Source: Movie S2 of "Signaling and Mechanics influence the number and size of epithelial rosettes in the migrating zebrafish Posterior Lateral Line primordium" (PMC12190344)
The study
The authors film the primordium, a group of about 140 cells that migrates under the skin towards the tail and forms and deposits sensory organs (neuromasts). Within it, cells constrict apically to form epithelial rosettes. They alter cell migration and combine live imaging with computer models to ask how signalling and mechanics act on rosettes.

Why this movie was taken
To film a primordium in which the chemokine cxcl12a (sdf1a) is broadly induced. A living Tg(cldnb:lyn-egfp); TgBAC(cxcr4b:h2a-mcherry); Tg(hsp:sdf1a) embryo was heat-shocked at 27-28 hpf (37.5°C, 20 min); imaging began within 10 min. Top: membranes (lyn-EGFP), warmer hue = brighter; bright foci can mark apical constrictions. Middle: nuclei (H2A-mCherry), grey. Bottom: merge, membranes green, nuclei magenta. Spinning-disk confocal, 5 min per frame, clock (h:min) 00:00 to 14:10. The stage was shifted by hand during imaging and images stitched. Scale bar length not stated.

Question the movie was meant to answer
How do the primordium's movement and shape, and the number, position and size of its apical constrictions, behave over time after cxcl12a induction?

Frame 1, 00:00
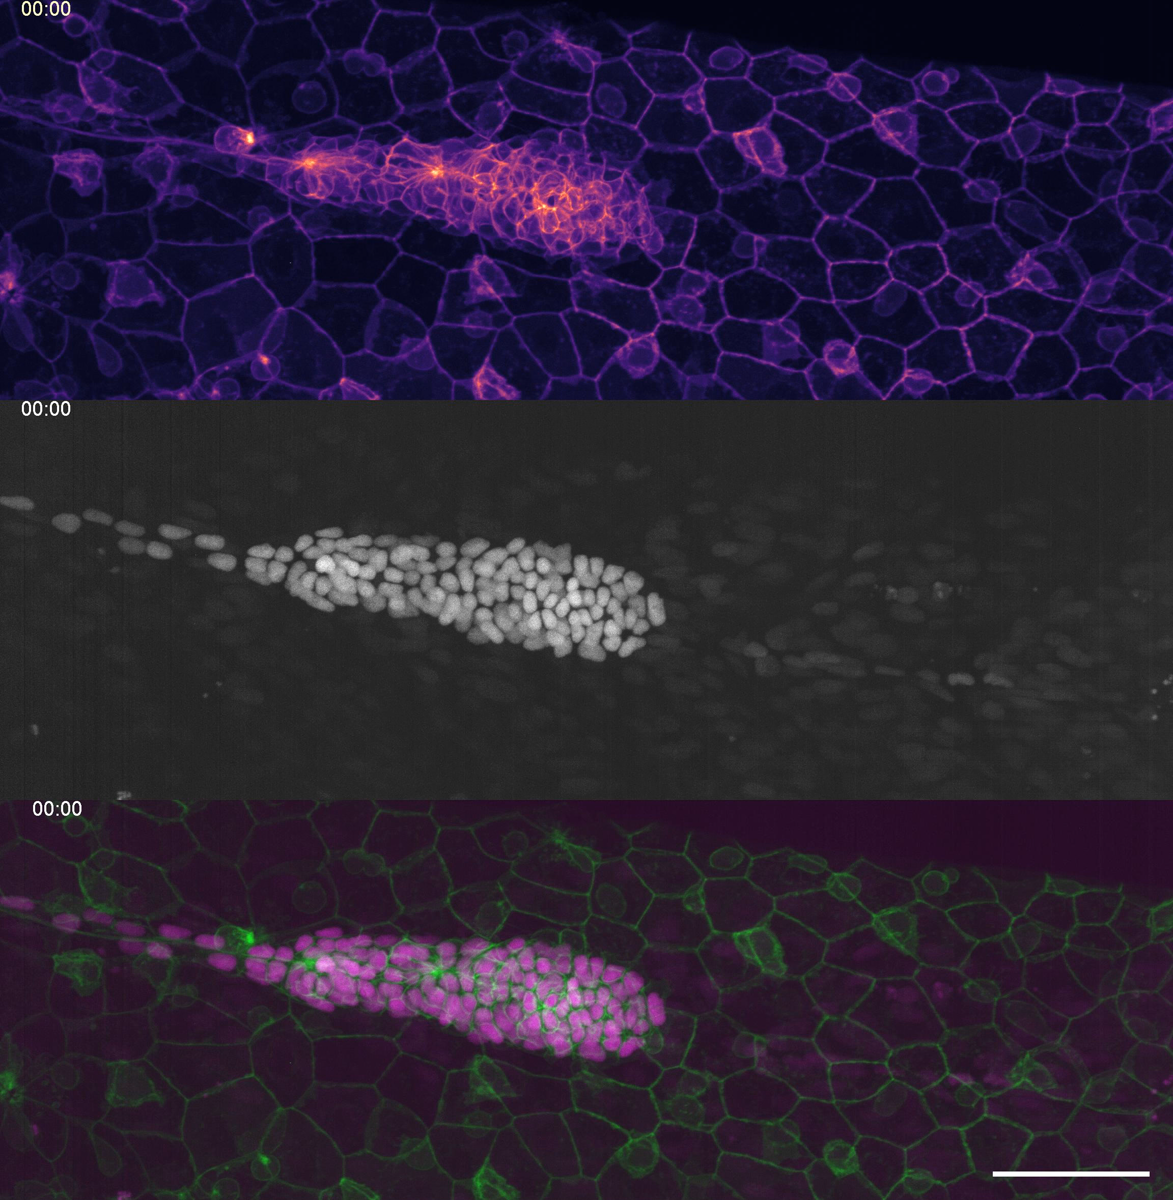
The primordium is still in its normal migrating form, because cells need time to make and secrete Cxcl12a after a heat shock that ended only minutes ago. It is a compact, elongated cluster beneath the skin, with a broad, rounded front toward the tail and a tapered rear continuous with a thin file of cells, probably interneuromast cells it has already laid down. Lyn-EGFP also outlines the large overlying skin cells; H2A-mCherry, driven by cxcr4b regulatory sequences, picks out the tightly packed primordium nuclei.

From other work, leading cells use Cxcr4b to follow a stripe of Cxcl12a, while Ackr3b (Cxcr7b) at the rear removes the ligand, so the group generates its own gradient. Wnt activity at the front sustains Fgf signalling behind it, which drives apical constriction into rosettes, the future neuromasts.

Here membranes converge on two sharp foci in the trailing half, which fits established rosettes, and on a broader bright patch nearer the front, perhaps a younger one. The separate spot just behind the rear may belong to a skin cell.

Chemokine made everywhere should swamp the gradient. The experiment therefore asks whether rosettes stay in number, place and size when directed migration is lost.

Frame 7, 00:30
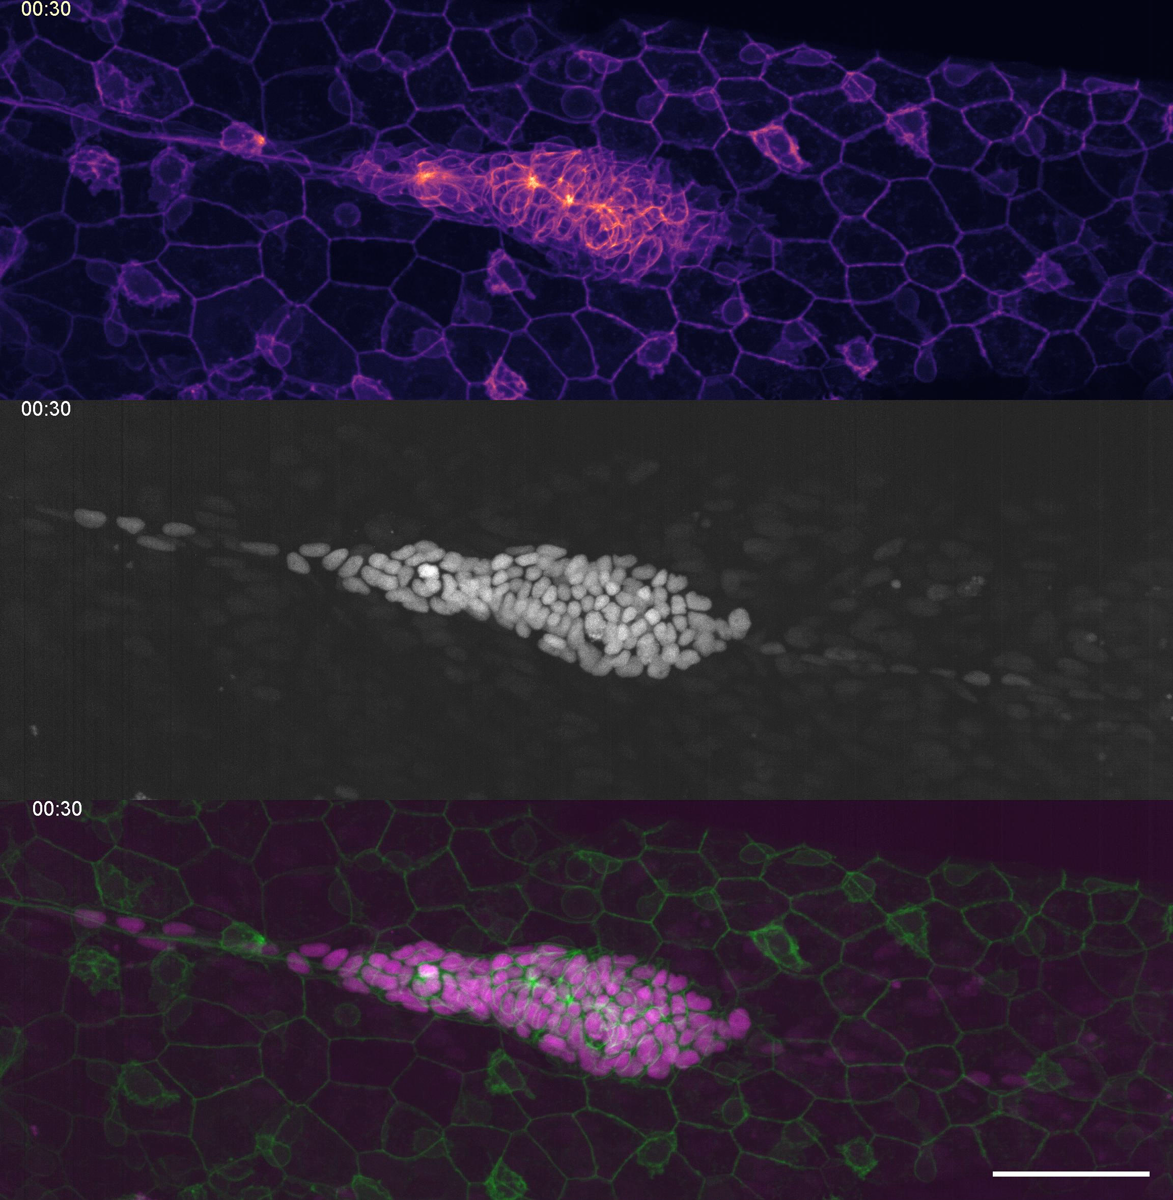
The primordium is still migrating toward the tail at a steady pace, so the guidance gradient has not yet failed. Relative to the overlying skin its front gains almost the same distance every five minutes, about a fifth of the primordium's own length in half an hour, while one leading cell pushes ahead of the rounded front. The study's wild-type control covers more than a quarter of its length in the same time, so ectopic Cxcl12a may already be blunting the gradient, but one embryo of each kind cannot exclude ordinary variation in speed.

The two trailing rosettes persist and travel with the group, moving farther than the front; the rear one gains nearly half as much again. The cluster's front half therefore becomes broader, with a narrower neck behind it, as would happen if followers outpaced the leaders. A second sharp lyn-EGFP focus now lies just ahead of the middle rosette, perhaps a new apical constriction or a rearrangement of that rosette, while the foremost patch stays diffuse.

The bright spot behind the rear stayed with the skin as the primordium moved away, supporting its identity as a skin cell.

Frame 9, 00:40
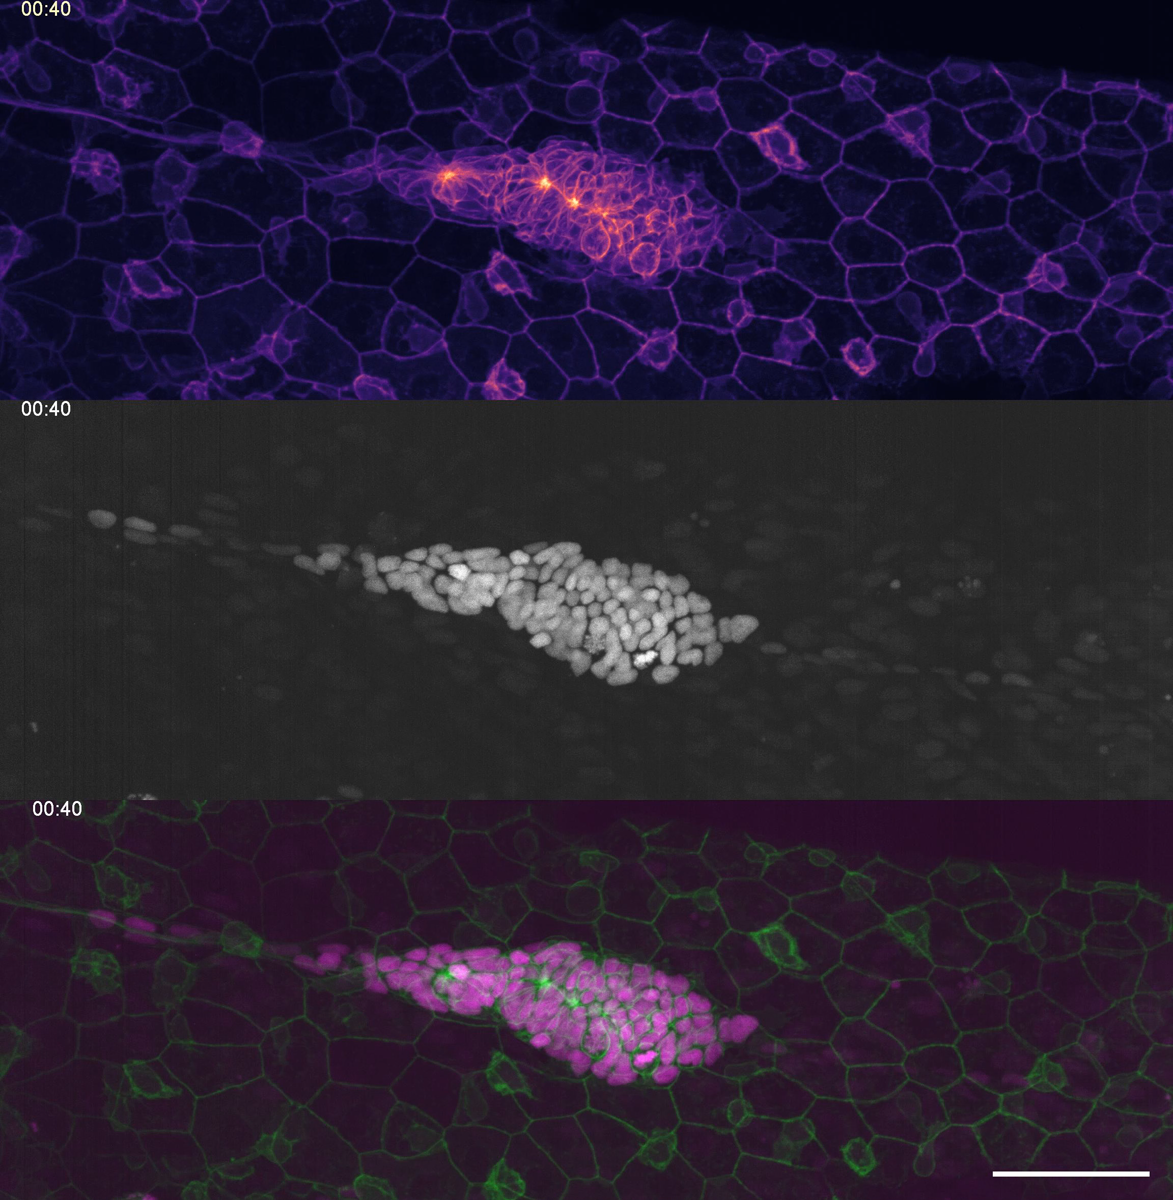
The primordium is still moving tailward, but it is compacting from behind as its rear advances faster than its front. The rearmost rosette moves about twice as far as the middle one, while the leading cell gains little ground, so the cluster shortens, as expected if leaders are losing directional cues before followers stop. Early flattening of the Cxcl12a gradient could cause this, but so could a normal catch-up phase of the rear. A few rear cells lag behind the compact body and may be joining the interneuromast chain.

All three apical foci persist. The extra focus ahead of the middle rosette remains sharp and lies slightly closer to it, which favours a real constriction, though not necessarily a separate rosette.

Two cells in the front half are in mitosis: one has aligned its chromosomes into a compact plate, while its neighbour's chromatin is still clumped. Both have rounded up within ring-like lyn-EGFP outlines, so part of the foremost bright patch, earlier suggested as a young rosette, probably reflects mitotic rounding.

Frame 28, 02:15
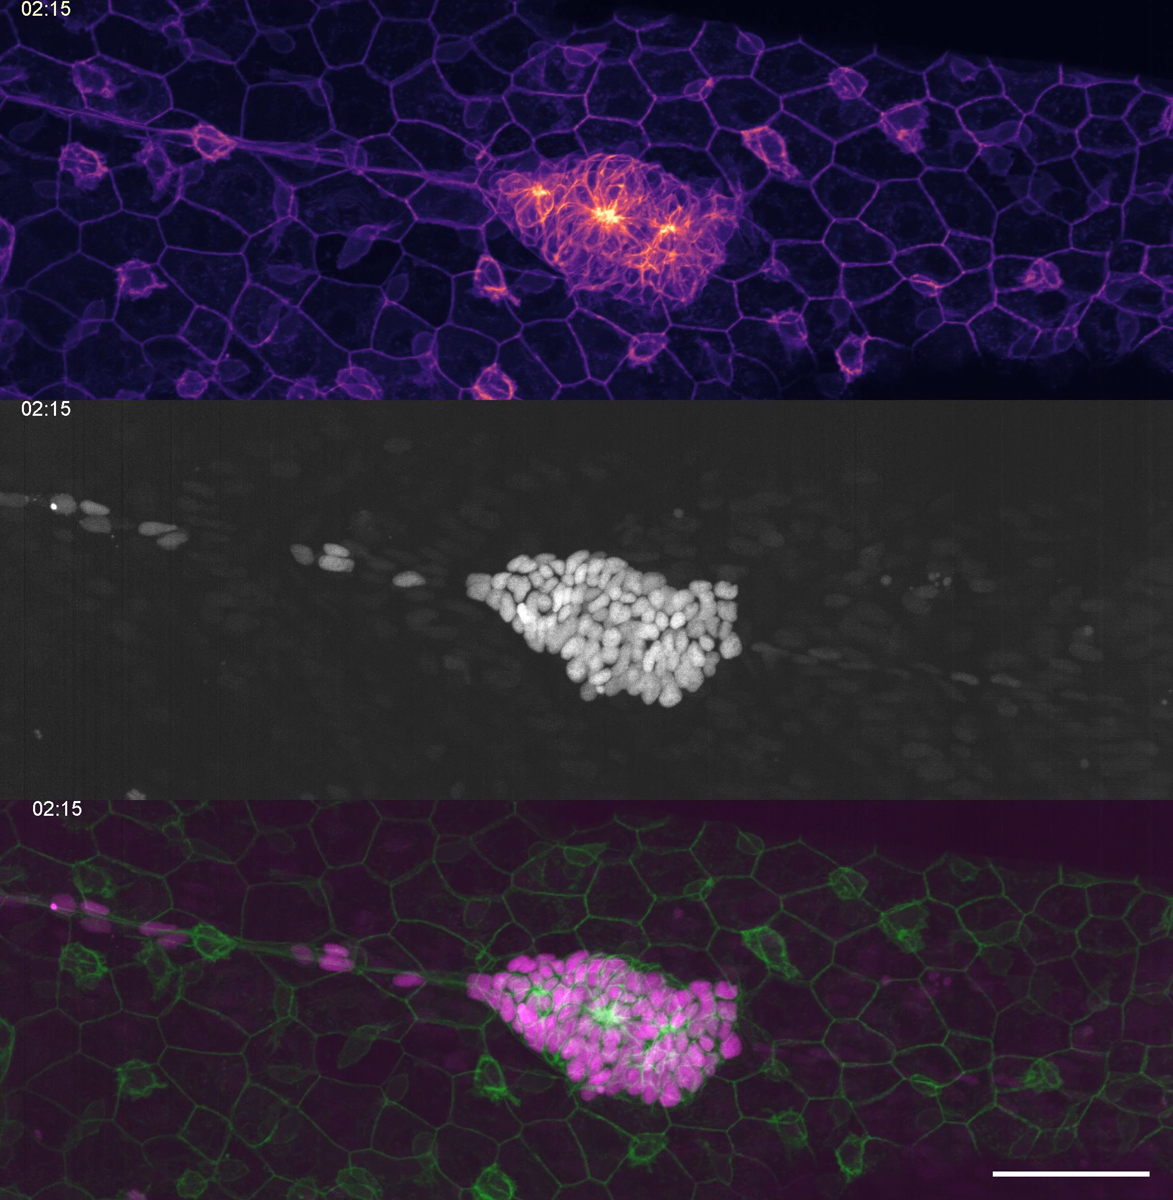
The primordium's front has stopped advancing, and its rear is closing up against it. The front gains almost no ground relative to the skin over 95 minutes, whereas the study's wild-type control keeps moving steadily by more than half its own length per hour. This favours loss of guidance over a normal catch-up phase, probably because ectopic Cxcl12a has overwhelmed Ackr3b's ability to maintain a gradient. The protruding leader draws back into the group by 01:30. The rear and its rosette keep coming throughout, ever more slowly, leaving a shorter, somewhat broader cluster while a few trailing cells remain behind in the interneuromast chain.

Apical constriction continues without forward migration. The middle rosette's two foci merge by about 00:55, so the extra one was probably part of that rosette or was absorbed by it, and the merged bright focus then grows several-fold in area. The rear rosette persists, closer to its neighbour. By 02:15 a third focus has sharpened near the front, probably a maturing rosette, which suggests that local Fgf-dependent constriction is still working.

A division near the rear rosette at about 01:45 shows that proliferation continues too. A small compact H2A-mCherry body appears at the ventral margin from about 00:55, an early hint that a cell is dying.

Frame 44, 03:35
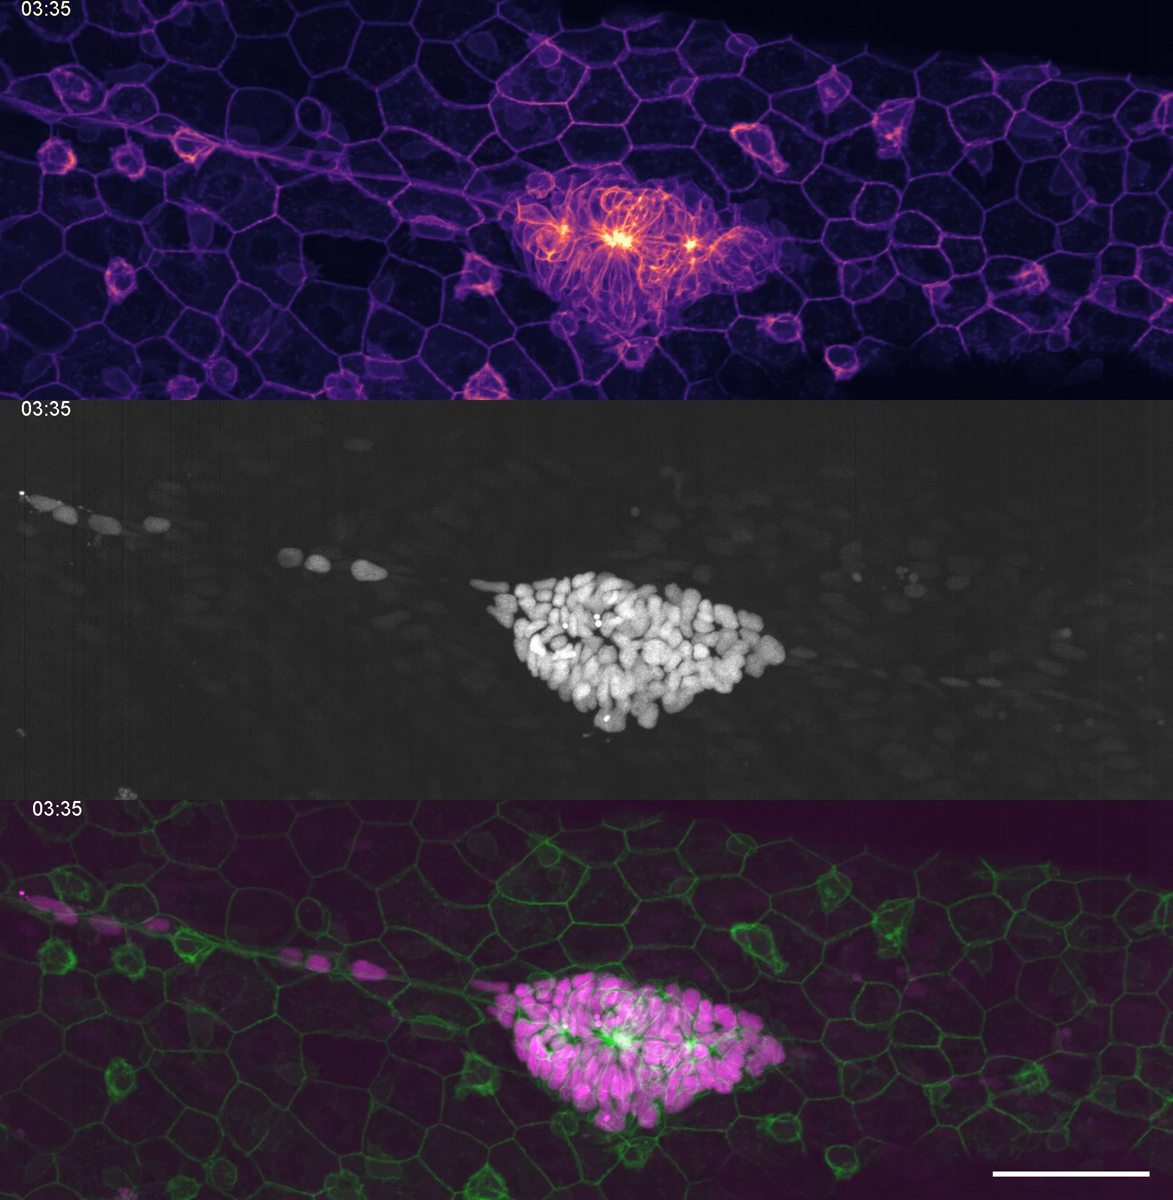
The primordium remains mostly stalled, but after about 03:10 its front draws into a point and extends tailward, so the arrest at 02:15 was not a complete, permanent stop. The rest of the body only creeps relative to the skin, so this is largely a shape change. It could be early recovery of guidance as Ackr3b removes excess Cxcl12a, or leaders probing without a stable gradient. The rear keeps compacting, becoming blunter and bringing its rosette closer to the middle one, while a thin tail cell stretches toward the interneuromast chain.

All three apical constrictions persist. The front focus becomes tight and distinct, strengthening its reading as a maturing rosette; the middle focus enlarges further, with elongated nuclei arrayed around it, consistent with constriction continuing or apices gathering.

Beside the middle rosette a cell rounds up with clumped chromatin from about 03:20, so cells are still entering mitosis. Compact H2A-mCherry spheres appear next to it from about 03:15, and the small body at the ventral margin, present since the first hour, slips outside the cluster by 03:00. These suggest that a few cells are dying, perhaps from heat stress or normal turnover.

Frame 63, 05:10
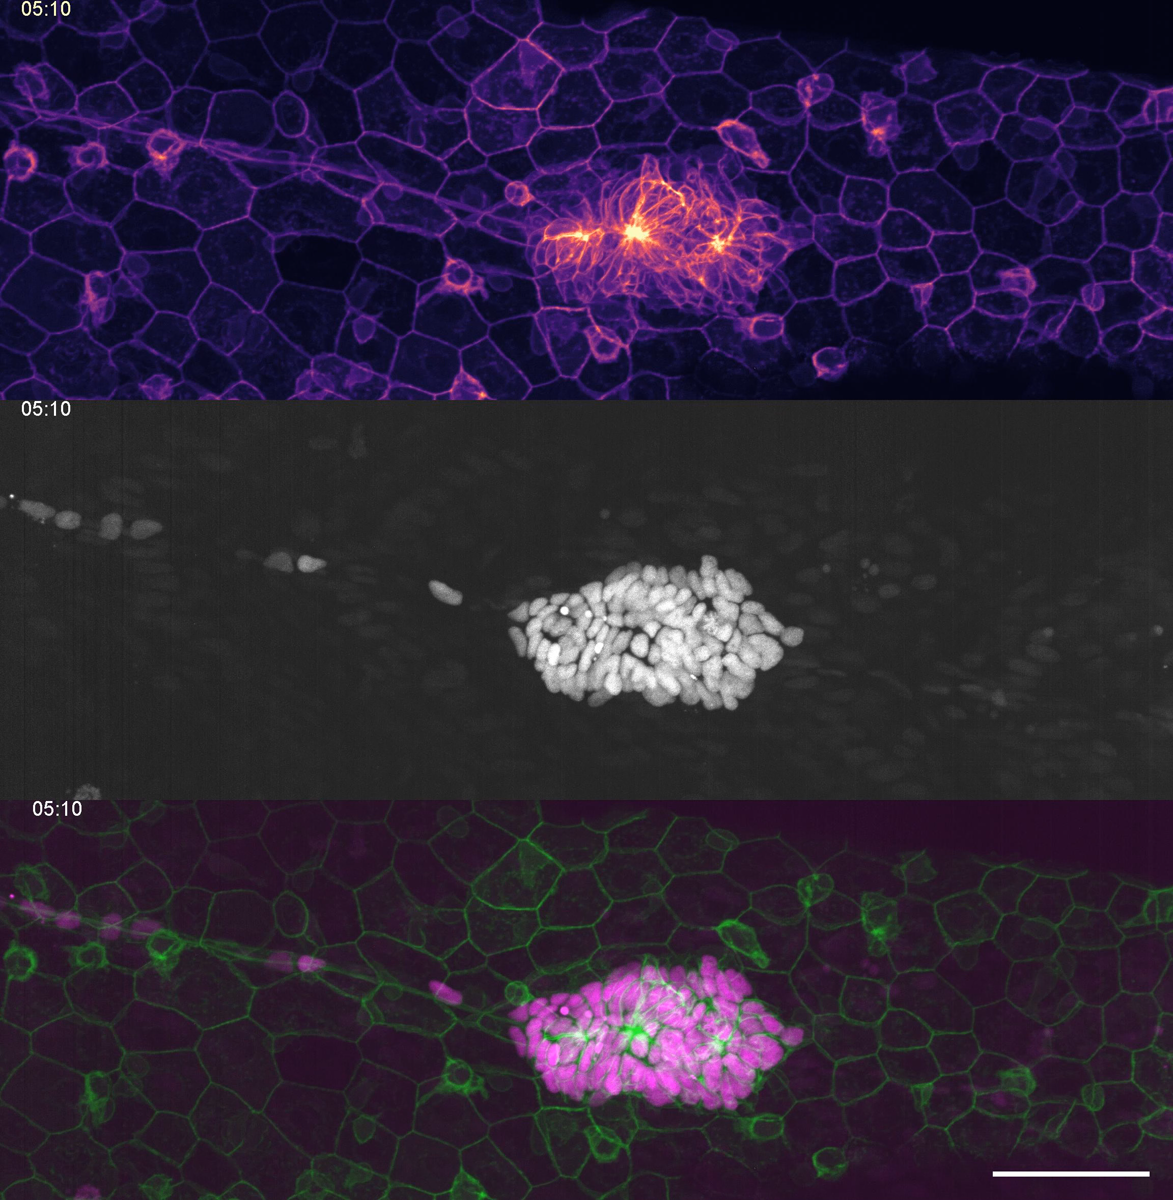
The primordium has not resumed sustained migration, but it creeps tailward with front, rear and rosettes advancing by similar small distances relative to the skin. Its pointed front rounds off by about 04:20, then a single leading cell pushes out by 04:55. This favours intermittent probing without a stable Cxcl12a gradient over the recovery of guidance suggested earlier. The ventral bulge is drawn into the body, probably by cell cohesion. Behind it, one chain cell moves quickly toward the primordium until about 04:35 and then stays put, so motility itself is not lost.

Three apical constrictions remain without visible merging. Cells now radiate clearly around the front focus, supporting rosette maturation, while the rear focus stretches into a short seam, perhaps an elongating or rearranging apical surface.

A cell between the rear and middle rosettes separates its chromosomes at about 04:00, so proliferation continues through the stall. Bright H2A-mCherry fragments come and go at the ventral margin, and a compact round body persists near the rear rosette, consistent with continuing death of a few cells.

